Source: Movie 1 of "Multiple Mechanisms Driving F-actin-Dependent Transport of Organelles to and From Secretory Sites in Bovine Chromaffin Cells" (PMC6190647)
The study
The authors culture chromaffin cells isolated from bovine adrenal glands, depolarise them with high potassium to trigger secretion, and use live confocal microscopy to study the F-actin cytoskeleton and organelles during stimulation.

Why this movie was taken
It is part of the basic description of stimulated cells at room temperature (22 °C), with no drug treatment stated. One living cell expresses EGFP-LifeAct (green), a peptide that binds F-actin; nothing else is labelled. It is a single panel showing the equatorial confocal plane. The file opens with a text card. "S" marks the time of stimulation (59 mM KCl), and arrows are overlays added by the authors. The paper describes 60 s recordings with stimulation from 10 to 50 s; playback is 5 times accelerated. The frame interval and the scale of this file are not stated; the paper gives chromaffin cells as about 20 µm across.

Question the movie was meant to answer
Does the F-actin at the cell edge, or the overall outline of the cell, change when the cell is depolarised, and if so where and when?

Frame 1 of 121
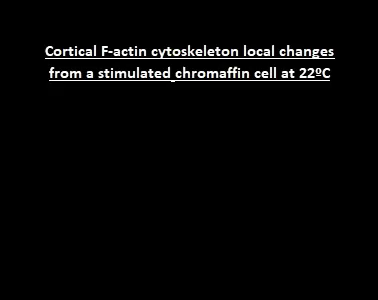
The chromaffin cell of the adrenal medulla stores catecholamines in dense-core granules and releases them by exocytosis when it is depolarised. In the animal, acetylcholine from the splanchnic nerve does this; here 59 mM KCl will shift the potassium equilibrium potential, depolarise the membrane and open voltage-gated calcium channels, so that calcium entering beneath the membrane triggers granule fusion. Just inside that membrane lies a cortical mesh of actin filaments. Earlier work describes it as both a barrier that restrains granules and a scaffold that holds and transports them, and shows that calcium can remodel it through severing proteins such as scinderin and through myosin II, which can also make it contract.

EGFP-LifeAct binds these filaments, so in an equatorial section the cortex should appear as a ring whose brightness reports local F-actin density and whose contour approximates the cell outline. The experiment asks whether that ring thins, breaks, thickens or bends during depolarisation. At 22 °C, below body temperature, enzyme-driven remodelling and motor activity are probably slowed.

The cell's state cannot yet be judged: this frame holds only the title card, which announces local cortical changes but is not evidence of them. The resting cortex before KCl will be the baseline.

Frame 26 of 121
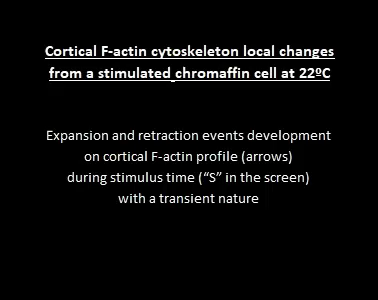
The chromaffin cell has still not appeared, so nothing about its cortex can be read yet; only the authors' claim has become more specific. Their card now says that the cortical F-actin profile expands and retracts at arrowed places during the stimulus, and that these events are transient.

If that holds, the cortex would be deforming locally and reversibly rather than simply dissolving. Outward bulges could arise where calcium-dependent severing softens the mesh and internal pressure pushes the membrane out, or where new actin polymerises; inward movement could reflect myosin II pulling on the network. These are candidates only, and LifeAct alone cannot separate them. A real response should begin after "S", stay confined to certain stretches of the edge and then reverse, whereas drift, a focus shift or KCl-induced swelling would tend to move or change the whole outline.

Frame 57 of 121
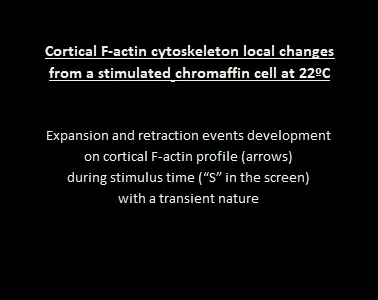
The chromaffin cell is still not on screen: the same text card has been held since the last note, so this interval says nothing about its cortex, at rest or under depolarisation. The expansion and retraction of cortical F-actin remain the authors' statement, not something this movie has yet shown.

Almost half the file has now passed without the cell, so frame number cannot be read as time since the recording began. The resting cortex and the delay to any response will have to be timed from the cell's first appearance and from the "S" mark. That delay matters because calcium entry and the first granule fusions in chromaffin cells are known to follow depolarisation within a fraction of a second, whereas actin remodelling usually takes seconds. A bend in the cortex that lags "S" by seconds would therefore fit remodelling downstream of calcium, though timing alone would not prove it.

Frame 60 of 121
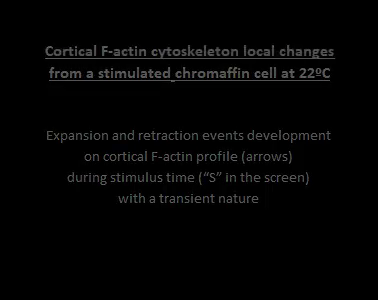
The chromaffin cell still cannot be seen, so its cortex remains unread at rest and under KCl; the text card is only fading out. If the cell fades in the same way, an early rise in EGFP-LifeAct brightness would come from the editing and not from actin polymerisation, so the resting baseline should be taken once the brightness settles.

If the 61 remaining frames hold the whole 60 s recording, each covers roughly one second, with about ten frames of rest before "S". That is a guess, to be checked against when "S" appears. At that spacing, calcium entry and the first granule fusions would fall between frames, while actin remodelling or myosin II-driven contraction lasting several seconds could be followed. The movie would then show how the cortex reshapes during secretion, but not whether it moves before or after the first fusions.

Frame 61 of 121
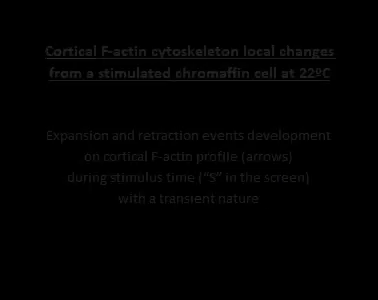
The chromaffin cell has still not come into view. Only the last trace of the text card remains, and even strong brightening brings up no EGFP-LifeAct signal behind it, so this interval says nothing about the cortex at rest or under KCl.

When the cell appears, its behaviour before "S" will matter as much as its shape. Cortical actin in living cells is known to turn over continually, with filaments assembling, being severed and being pulled by myosin II even without a stimulus. The resting edge may therefore already be uneven in F-actin density and shift slightly. Only bulges or indentations clearly larger than that resting movement, beginning after "S", could reasonably be linked to depolarisation and calcium entry.

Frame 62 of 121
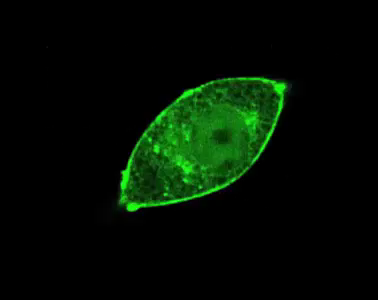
The chromaffin cell, now visible, is at rest: with no "S" on screen, this is the pre-KCl baseline. EGFP-LifeAct shows a thin, unbroken actin cortex with a smooth, outwardly curved contour, consistent with a network under tension resisting internal pressure. F-actin thickens at both tapered ends and in patches along one flank. The ends are probably adhesion sites or small protrusions that stretch the cell into a lemon shape, so these patches must not be counted as responses to depolarisation.

Inside, a fainter mesh surrounds dark gaps, probably granules, mitochondria and other organelles excluding the probe, while brighter clumps beside the nucleus could be actin-rich structures or probe aggregates. The even nuclear signal is probably mostly unbound probe, which is small enough to enter; the dark spot within it is likely the nucleolus.

The cell appears abruptly at apparently full brightness, so the fade-in I warned of seems not to apply.

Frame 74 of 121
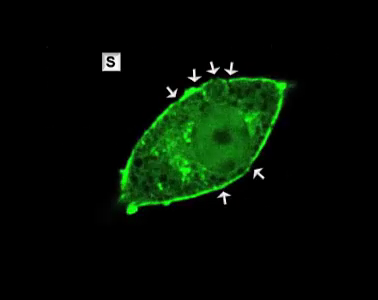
The cell edge now loses its smooth curve, which the resting cortex had kept up to "S" and for about three frames after it. Angles first appear along the flank beside the nucleus and on the opposite edge. A rounded compartment then shows at that opposite edge, with F-actin thinned over its outer face, a patchy F-actin arc on its inner side and notches flanking it. The ends and nucleus hold position, so these are local changes, not drift or uniform swelling.

Probably myosin II pulls neighbouring stretches straight while the cortex gives way in between. The compartment could be a bleb-like separation of membrane from cortex, with the arc as displaced actin, or an actin-coated organelle pressing from below; its top barely passes the resting outline.

The deep clumps were already rearranging before "S", and their bright area, steady until now, has only just begun to shrink, so a response there is not yet clear.

"S" came on after six cell frames, not the ten I guessed. Either the frames are more than a second apart, or the clip or the mark cuts the baseline short. The delay to the first bend is therefore uncertain, and cannot yet be used to argue for slow actomyosin remodelling.

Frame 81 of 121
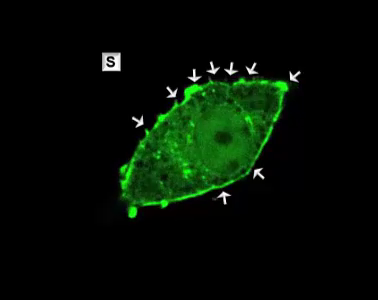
The depolarised cell now responds along much more of its edge, with F-actin gathering into small outward projections while neighbouring stretches stay taut. About two fifths of the edge has left its resting position, against under a tenth in the last note. Short spikes and knobs appear one after another along the edge opposite the nuclear flank, the patch there thickens, and a short projection on the side of one tip curls into an F-actin-lined loop; a knob also grows on the flank between that tip and the nucleus. Calcium-driven actin assembly could push these out, or contraction could buckle slack membrane and cortex into folds; membrane added by exocytosis might supply some slack. LifeAct alone cannot separate these.

Beside the nucleus the cortex straightens and its corner sharpens, as if tension, probably from myosin II, were pulling it across the stiff nucleus. At the other tip a thin process brightens, then fades almost completely, so it retracted or left the plane.

The compartment's inner F-actin arc breaks into specks and its outer face sinks inward, which argues against a growing bleb. The deep clumps lose more than half their bright area, after holding steady before "S", so this loss now looks like part of the response; transfer of their actin to the edge is unproven. The nucleus has not moved and keeps its outline, which argues against a large focus shift.

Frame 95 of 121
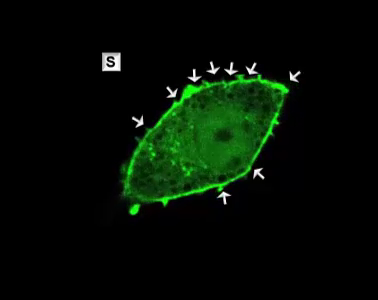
The depolarised cell is now partly undoing its deformations while making new ones elsewhere, so its cortex is being reshaped locally rather than dissolving. On the edge opposite the nuclear flank, one knob flattens and the dented stretch rounds outward again. The tip that bore the F-actin loop also loses its angle and draws slightly inward, leaving its bright terminal stub apart. Meanwhile, short F-actin spikes appear on the nuclear flank and beside the far tip, and a fleck outside the cell joins the edge as a knob. Falling tension could let pressure round some stretches while actin assembly or folding raises projections on others. The sharp corner beside the nucleus persists, so tension probably remains there.

The compartment and the actin streak beside the nucleus disappear, and the deep clumps shrink to roughly a quarter of their resting area or less. The edge meanwhile carries slightly more F-actin than at rest. That pattern would suit actin moving from deep stores to the cortex, but separate loss and assembly, with some bleaching, would look the same. The nuclear outline now blurs although the nucleolus stays sharp and dark, so my earlier argument from a steady nucleus is weaker: a small focal shift could explain part of this, including some smoothing and spikes.

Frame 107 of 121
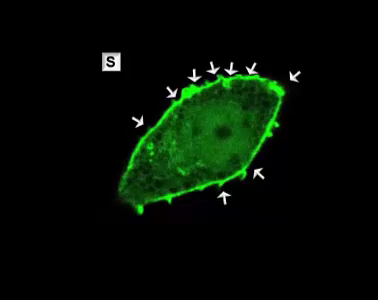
The depolarised cell now draws in its longest flank while gathering F-actin both inward and outward. The stretch between the end with the stub and the corner beside the nucleus moves inward by about 7 pixels, some 3% of the cell's length, and straightens; this is the largest change of outline so far. The nucleus shifts the same way by about 4 pixels, as if pushed or carried along. Probably myosin II shortens the cortex there, so my suggestion of falling tension does not hold for the whole cell.

On the opposite edge, near where the compartment's notch had been, a small cortical speck grows over several frames into a hooked or looped F-actin pocket projecting into the cytoplasm. It could be an infolding of slack membrane, perhaps the start of bulk endocytosis retrieving membrane added by exocytosis, or actin assembling around a fused or docked organelle. No membrane or granule marker is present to decide.

Spikes on the nuclear flank thicken into knobs, and one appears at the persistent corner. The far tip blunts and draws back as its F-actin patch thickens, which fits local contraction. Deeper, a clump resolves into a small F-actin ring that persists, perhaps coating an organelle. The nuclear outline remains blurred, so a focal shift may contribute, but the gradual growth of the pocket and knobs favours real remodelling.

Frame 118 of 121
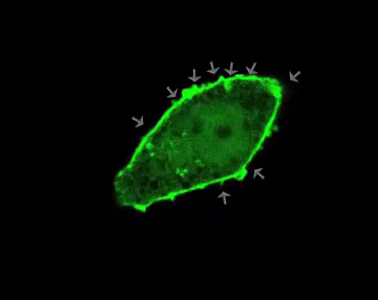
The cell now bulges at the end bearing the stub, its largest outward deformation so far. The tip begins rounding out just before "S" disappears, enlarges over several frames, then slows. F-actin over its outer face is thin and patchy, while dense cortex bends inward at its base and the adjoining flank straightens. This fits a bleb-like failure: contraction, probably by myosin II, raises pressure and pushes cytoplasm, with its organelle gaps, through the weakest cortex. Loss of adhesion or local swelling could contribute. The stub flattens into the edge, so membrane folds there may have supplied surface.

Elsewhere the nuclear corner gains a thicker F-actin knob, the inward pocket persists, the flank beside the nucleus stays drawn in and some spikes on it shorten. The edge therefore has not recovered its resting smoothness in the few frames after "S", though calcium may still be clearing.

"S" lasted 44 frames, so a 40 s stimulus fits my first guess of about one second per frame. If the stimulus ended when "S" disappeared, it began about four frames after the mark came on, just as the edge first bent. The first response could therefore have been almost immediate rather than delayed by several seconds.

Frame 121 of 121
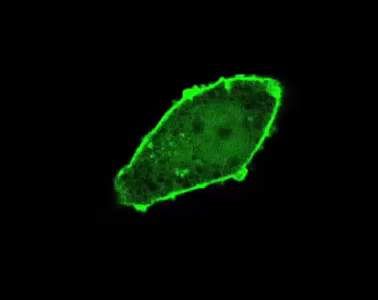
The cell ends the recording still deformed, so its cortex does not return to its resting outline in the roughly ten seconds after "S". The end bulge barely changes. F-actin over its face stays thin except at its shoulder; its rim looks brighter only in the last frame, which is also rendered more sharply, so cortex reassembly there cannot be claimed. In blebs of other cells, actin reforms under the membrane once expansion stops and retraction takes a further one to two minutes [PMC4632591], so this clip would be too short to show recovery. The knob at the nuclear corner has a slightly dimmer spot within its F-actin, suggesting a small cortex-lined protrusion or fold rather than a solid actin clump. The inward pocket persists with a thin inner tail.

Overall, depolarisation is followed within seconds by local bulges, folds and F-actin accumulations around a largely preserved cortex. Some reversed, supporting transience for those sites only. One cell with a short baseline cannot exclude effects of solution exchange or focus, nor show whether calcium or myosin II was responsible.

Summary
The chromaffin cell encloses its cytoplasm in a thin actin cortex, which probably resists internal pressure under tension. Depolarisation is known to admit calcium, triggering granule fusion and altering actin severing, assembly and contraction; here EGFP-LifeAct reports only F-actin.

Title cards fill frames 1–61. At rest (from frame 62), the cortex is continuous and smoothly curved. One frame is about 1 s: companion files hold 60 cell frames with about 40 under "S". Here "S" spans 44 frames (68–111), so a 40 s stimulus ending with it would begin near frame 72, and the lag to the first change is between nearly zero and 4 s. The edge bends at frames 71–72 and a rounded compartment appears beneath it by frame 74. Spikes and knobs spread by frame 81 as the deep F-actin clumps shrink. By frame 95 some features flatten while others arise. By frame 107 the flank between one end and the nuclear corner has drawn in, the nucleus has shifted the same way, and an F-actin pocket projects inward. One end begins bulging just before "S" disappears. About 10 s after "S" (frame 121), the bulge, pocket, corner knob and drawn-in flank remain.

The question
Largely yes for this cell. Its edge is steady before "S", and about 60% of it has moved by more than 2 pixels (about 1% of cell length) by frame 86. Where and when: the nuclear flank and opposite edge from frames 71–74; small projections in many places by frames 81–95; the flank beside the nucleus, drawn in by up to 8 pixels (about 4% of cell length), mostly at frames 91–107; one tip blunted by frame 107; the opposite end bulging from about frame 109. The cell section shrinks by about 4–5%. Cortical F-actin does not dissolve: signal summed across the edge rises by roughly 13% while the interior dims by about a quarter, some of which may be bleaching. Some features reverse, but others persist at frame 121, so transience is only partly supported. Earlier work reports the actin structure restored 40–50 s after stimulus onset [PMC5748413]; this outline was not.

Cause is not established by this movie: one cell, at most ten resting frames, no solution-exchange control and a possible focal shift. In a companion recording of a stimulated cell expressing non-phosphorylatable myosin light chain, the cell image changed much less. That supports a need for myosin II activity, but it is a single cell of different shape. LifeAct cannot show calcium, contraction or secretion.

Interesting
1. The end bulge begins late in stimulation, after the neighbouring flank has drawn in, with patchy F-actin over its face and dense cortex at its base. It could be a bleb driven by accumulated contraction. Confidence: bulge and order high, mechanism moderate to low. Test with a membrane marker, blebbistatin and longer recording, including isosmotic and solution-exchange controls.

2. The inward F-actin pocket grows from about frame 94, near where an earlier notch had been, and persists after KCl. It could be bulk endocytosis, a membrane fold, or actin around a fused or docked organelle; a companion movie shows an F-actin ring attached to the cortex beside an NPY-labelled granule during stimulation. Confidence: growth high, identity low. Test with an extracellular fluid dye, membrane and granule markers, and dynamin inhibition.

3. Deep F-actin clumps hold their bright area before "S", lose more than half of it within about ten frames of the first bend and fall to about a quarter or less, while the cortex thickens. Actin might redistribute to the cortex, or clumps might disassemble while new filaments form there; calcium-dependent cortical actin assembly is known in permeabilised chromaffin cells [PMC3734226]. Bleaching and a later focal shift could contribute, but the nucleus was steady during the main loss. Confidence in the loss is high, in transfer low. Test with fast z-stacks, photoactivatable actin and unstimulated controls.

